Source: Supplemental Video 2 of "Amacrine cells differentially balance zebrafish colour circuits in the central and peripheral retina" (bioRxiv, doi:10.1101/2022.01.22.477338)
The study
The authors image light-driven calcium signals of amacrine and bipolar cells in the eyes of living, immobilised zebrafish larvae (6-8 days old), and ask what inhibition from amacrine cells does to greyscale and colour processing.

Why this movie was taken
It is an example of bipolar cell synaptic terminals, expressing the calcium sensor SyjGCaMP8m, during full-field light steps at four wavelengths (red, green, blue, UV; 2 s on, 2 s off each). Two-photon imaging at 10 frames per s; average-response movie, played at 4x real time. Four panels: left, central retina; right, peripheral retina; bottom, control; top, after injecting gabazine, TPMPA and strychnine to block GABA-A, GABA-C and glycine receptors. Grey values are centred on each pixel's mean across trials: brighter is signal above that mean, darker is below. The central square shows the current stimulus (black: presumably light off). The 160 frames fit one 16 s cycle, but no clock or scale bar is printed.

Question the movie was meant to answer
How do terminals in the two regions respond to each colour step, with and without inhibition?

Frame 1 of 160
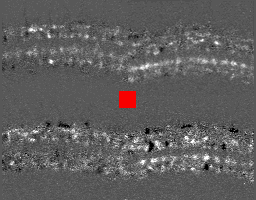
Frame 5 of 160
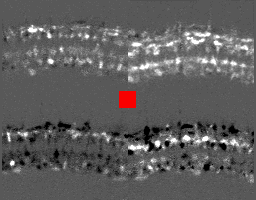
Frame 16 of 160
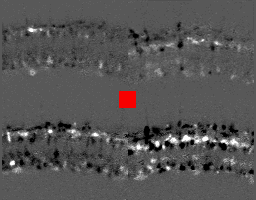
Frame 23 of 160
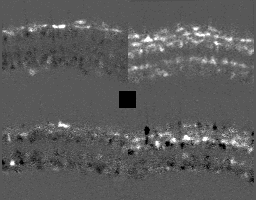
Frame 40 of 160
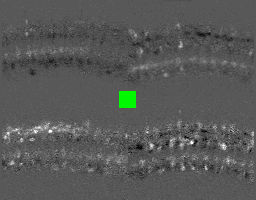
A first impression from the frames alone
A lower-band terminal stays high to red and is low through blue even without amacrine inhibition. The close-ups show one terminal holding calcium through red (5-19), flaring after green and blue end (64-69, 105-110), and staying as a dark spot among rising neighbours during blue (82-96). This corrects the notes' claim that blocked terminals at this depth only gain calcium with light. It was already somewhat below its mean before blue (80), so active suppression is likely but not proven. Inference: some colour opponency in the central ON layer is inherited from cones, so the amacrine sign reversal proposed for this layer would not explain every opponent terminal.

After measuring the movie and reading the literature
One colour-opponent terminal under block, already reported
With amacrine inhibition blocked, one bipolar-cell ending in a fish retina lights up when red or UV comes on but only when green or blue goes off; its dark spot during blue is just its resting dark level, and the paper already reports colour-opponent endings after block.

The test that the finding most needed came out against it. Calcium in this terminal does not fall during blue: the change from the dark just before is +2 +/- 4 early and -4 +/- 6 late, no more than the 4-level wander within one dark period. It was equally low before green. The dark spot is its ordinary dark level, shown below a mean raised by red, UV and two offset flares. Display clipping does not explain it, and in-plane bleed looks small, though out-of-plane light could still hide a small dip. Late green is 19 +/- 5 below dark, the only direct hint of suppression. Two other needed tests cannot be run: trial spread, and the same terminal before drugs.

What remains is timing. The terminal at (51,61) rises at red and UV onset, hardly responds to green or blue onset, and flares by about 200 levels when green and blue end, with no flare after red or after white. Mean-centring cannot produce that. In the blocked central lower band, 1 of 9 flare spots behaves this way; the other 8 also respond On to green and blue, and the one fails if the onset limit is set to 10 levels. One upper-band spot, at (49,36), follows it with r = 0.97. I claim nothing about the layer or a cell type.

The cause is untested. Cone inheritance is plausible for part of it: the drugs left cone tuning unchanged, and green cones respond with opposite sign to red and to green/blue (Fig S4). But no cone type there groups red with UV against green and blue, so I infer that a one-sign sum of cones would not suffice. Mixed dendritic signs, horizontal-cell input, other amacrine transmitters, or a colour-dependent On-Off response remain open. 'Inherited from cones' is therefore too strong for this terminal.

The general point is in the source paper. It reports many opponent terminals after block, plots one that is low in blue and flares at its offset (Fig 4G), maps opponent ROIs in the blocked central On-layer (Fig 6C), shows a red versus green/blue terminal keeping its opponency (Fig S7E), and says bipolar cells inherit opponency. Nearest papers opened are its published version, PMC7619013, and PMC8669161, with a triphasic bipolar cluster. New here is one example, perhaps in two layers; evidence for a shared cell is one pair, with no visible axon.

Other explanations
1) The blue dark spot is a mean-centring effect: about 85%, shown by the flat trace; it cannot create the offset flares. 2) Colour-dependent On-Off response unmasked by block rather than steady opponency: about 25%. The paper reports unmasked On-Off terminals, and 8 of 9 flare spots here have On plus offset responses, which favours a continuum; against it, this spot has almost no green/blue On and no red or white Off. 3) Two overlapping terminals: about 10%; an achromatic Off partner should flare after red or white, and does not. 4) Incomplete block or other amacrine transmitters: about 15%, untestable here. 5) Motion or display artefact: under 3%; the flare is one compact spot without a matching dipole. Rivals 1 and 2 can both hold together with the best explanation.

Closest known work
Nearest: PMC7619013 (opened at passages), the Cell Reports version of this study: opponency persists without GABA/glycine inhibition and is partly inherited; it is population data and does not single out this terminal. PMC8669161 (opened at passages), Bartel et al. 2021: two longer-wavelength axes probably inherited from cones, and one triphasic bipolar cluster (C7) with two zero crossings, the nearest functional match; no drug block. PMC4848346 (abstract only): crossover inhibition, no colour. Left as new: only the single red+UV versus green+blue example under block, n = 1 lower-band terminal (2 with the upper one).

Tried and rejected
Blue below dark: 0 of 9 lower-band flare spots in blocked central (a check values); by pixel clusters 0 in blocked central, 0 in blocked peripheral, 3 in control central, 4 in control peripheral. Same-profile spots elsewhere: 0 of 3 blocked peripheral lower, 1 of 20 control central, 2 of 11 control peripheral, and in the blocked upper band 2 to 6 of 13 depending on cut-off (1 of 13 by the strict ratio), so the count is threshold-sensitive. Repeating bistratified type: cross-correlation 0.79-0.84 fell to -0.11 at the same lag without this pair. The spot at (32,72), dark in blue too, is On to red, green and UV with no offset flare. Bleed-corrected suppression: not used, the fraction is assumed.

